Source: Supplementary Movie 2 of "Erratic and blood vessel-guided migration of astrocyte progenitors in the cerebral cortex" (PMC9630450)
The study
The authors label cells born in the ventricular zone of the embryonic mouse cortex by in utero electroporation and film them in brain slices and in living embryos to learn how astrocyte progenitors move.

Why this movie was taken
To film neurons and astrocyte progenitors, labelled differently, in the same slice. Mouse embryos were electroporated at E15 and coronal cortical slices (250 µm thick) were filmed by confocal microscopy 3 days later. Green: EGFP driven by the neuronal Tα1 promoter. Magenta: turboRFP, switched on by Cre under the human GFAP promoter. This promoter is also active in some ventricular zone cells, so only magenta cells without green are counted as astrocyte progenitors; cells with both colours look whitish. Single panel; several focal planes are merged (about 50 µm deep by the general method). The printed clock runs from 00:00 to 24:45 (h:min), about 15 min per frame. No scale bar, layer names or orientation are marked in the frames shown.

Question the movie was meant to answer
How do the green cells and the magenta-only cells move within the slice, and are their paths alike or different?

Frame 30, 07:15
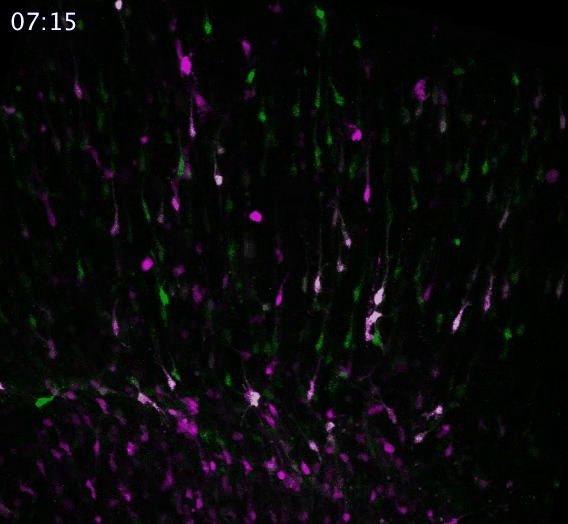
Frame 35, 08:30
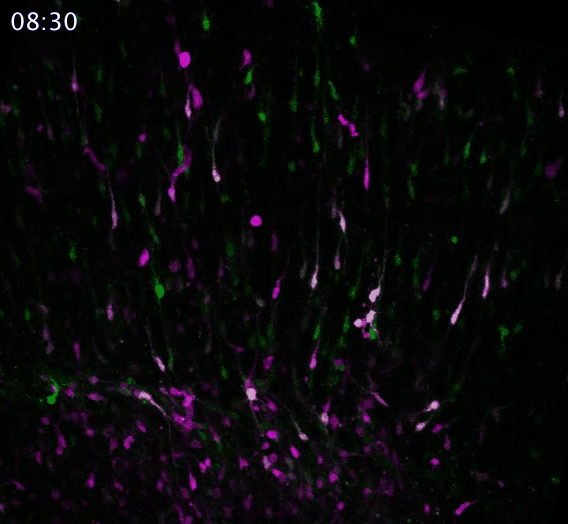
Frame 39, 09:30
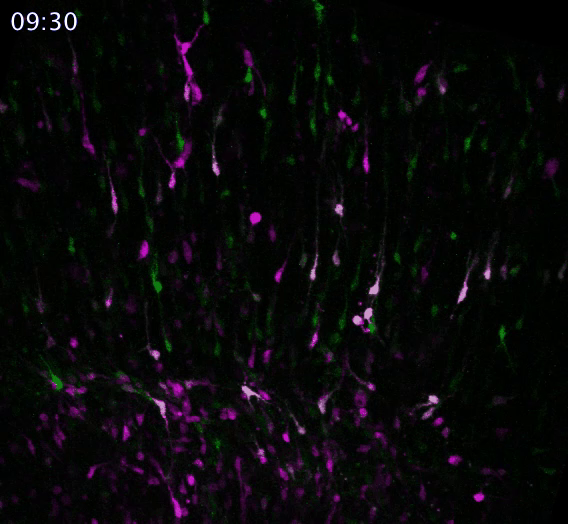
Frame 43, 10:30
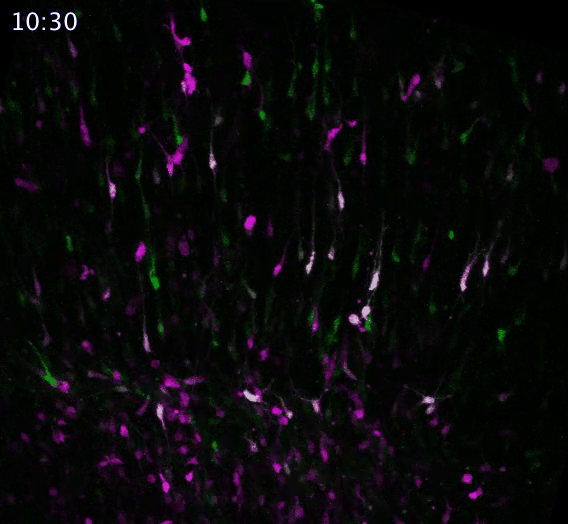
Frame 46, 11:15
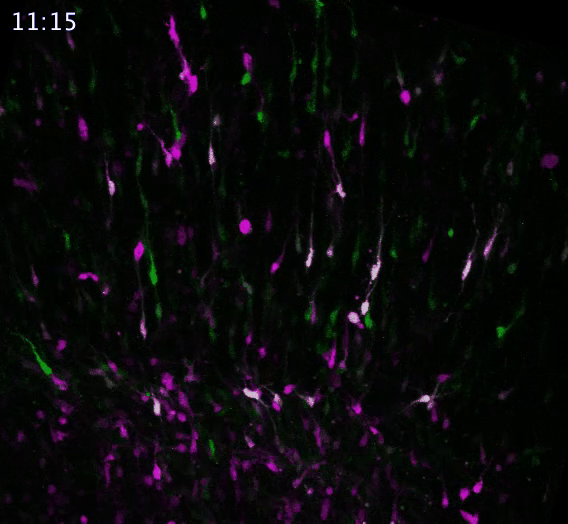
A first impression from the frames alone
One turboRFP-only cell switches from a rounded ventricle-ward slide to process-led pia-ward movement. The frames show this cell round and nearly still until about 07:00, then sliding ventricle-ward about five soma widths by 14:00 with no visible process. It grows a pia-ward process by 16:15 and only shifts its body that way mainly after 19:15. Neuronal radial migration normally has a visible leading process, so a rounded translocation followed by a process-led one in the same cell may mean two motility modes. A bleb-based or amoeboid-like slide is inference; fine processes could be hidden.

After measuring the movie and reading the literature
Round glial cell reverses, then sprouts a process
One young astrocyte-lineage cell in a mouse brain slice moved back toward the ventricle while looking nearly round, then grew a process and followed it toward the brain surface, which fits the erratic movement the authors already describe and does not establish a second way of crawling.

What is missing comes first: this movie cannot show how the cell pulls itself along. That needs membrane label, separate focal planes, minute intervals, perturbation and more than one cell. The full sequence was seen in one cell.

Most labelled cells here climb toward the brain surface, and the tissue creeps the same way. One bright turboRFP-only cell does otherwise. For seven hours it is compact and rides with the tissue (y 234 to 217), then makes no net progress until about 10:15. Between 10:15 and 14:00 it moves 24 px toward the ventricle while neighbours continue pia-ward. It is the only verified reversal of this size among 33 red tracks, with one track unchecked and one a tracking swap. The move is about two cell widths, or three relative to tissue, not five.

From about 15:00 an extension grows toward the pia, reaching about four soma widths by 18:00, and the thick part of the cell follows, mostly after 18:00. Later it has processes at both ends and stalls. Process first, body second is seen.

That the backward move lacked a process is not shown. Most of it falls in frames 42-48, when a dim cell passes across the bright one in the merged planes. Wedges at frames 31-32 and short spikes at 52-53 are visible in the pictures, although my reach measure did not register the spikes. Against my reading, frames 50-51 and 54-59 look compact with no process at low threshold. But each pixel covers roughly two micrometres (estimate from Fig. 1g) and about 50 µm of depth is merged, so a short or tilted process could be missed. No bleb is identified.

Changing between compact and process-bearing shapes was also seen in one other cell of this movie, clearly in the Movie 5 cell and weakly in the Movie 1 cell. None of these repeats the compact backward slide.

The nearest paper I opened is the source. It reports erratic migration with frequent direction changes and short processes pointing various ways, and Fig. 1g holds a magenta zigzag that is probably this cell (inferred). I opened Figs 1 and 2, not Figs 3-8 or the supplementary figure pages. Only the order of shapes within one cell is left undiscussed in what I read.

My reading is one erratically migrating progenitor changing direction and shape, about 75%. A true change of motility mechanism is about 10% and untested. Interest is low.

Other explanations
1. Truly rounded, amoeboid or bleb-like translocation, then process-led movement (about 10%). For: compact outline in frames 50-51 and 54-59. Against: most of the displacement (217 to 235) falls in 42-48, when overlap hides the outline, and only about 7 px follows in 48-57; spikes at 52-53; no bleb seen; 1 cell.
2. Tissue drift or stage jump (under 3%). Against: neighbours move the opposite way.
3. Passive displacement by, or identity confusion with, the crossing dim cell (about 8%). For: the crossing coincides with most of the move, and the overlap itself can shift the centroid during 43-47. Against: at 48-50 two separate bodies are seen, the bright one below and the dim one above; the bright one stays at y 233-241 afterwards. The brightness argument is by eye; the thresholded mean (164-177) is too compressed to be a strong identity test. Contact in depth is unknown.
4. Vessel-guided move (can overlap with the main reading). About half of migrating CP progenitors use vessels at E17. Not testable here.
5. Mitotic rounding or a dying cell (about 2%). Against: compact for many hours, no division seen, active processes later.

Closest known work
Nearest, opened: PMC9630450 (source). Same: the cell class, the reversals, short processes in changing directions, and probably this very track. Left as new: only the within-cell order 'compact backward move, then long process, then body', seen in 1 cell. PMC3648797 (opened, passages): cultured oligodendrocyte progenitors move in a saltatory way and the soma front swells by about 15% before the body jumps; glial soma movement, but in culture and not a compact retrograde move. Not opened, search summaries only: PMC4231986 (multipolar neurons move erratically with changing processes, then become bipolar and go pia-ward; neurons, not astrocyte progenitors) and PMC4328143 (switch to stable-bleb amoeboid motility in early zebrafish cells; proposed mechanism, no evidence for it here).

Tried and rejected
Duplicate frames or splice: rejected. Drift: whole-field phase correlation and 12 regional correlations, pia-ward everywhere, mixing tissue shift with migration, so slow neighbours were used for the conservative estimate. The first regional script failed on a library argument and was redone. The dark top-right edge is a fixed image border, not pia. Identity swap at the crossing: judged unlikely from the pictures. Process-reach measure: finds the later extension but not the spikes at 52-53, so its negative result in 50-59 does not exclude short processes. Automated tracks contain at least one swap, so they serve as a distribution, not a count of reversals. Searches for rounded or amoeboid glial progenitor migration and process reversal found no match; weak evidence of absence. No tool calls were left for further figures or tests.

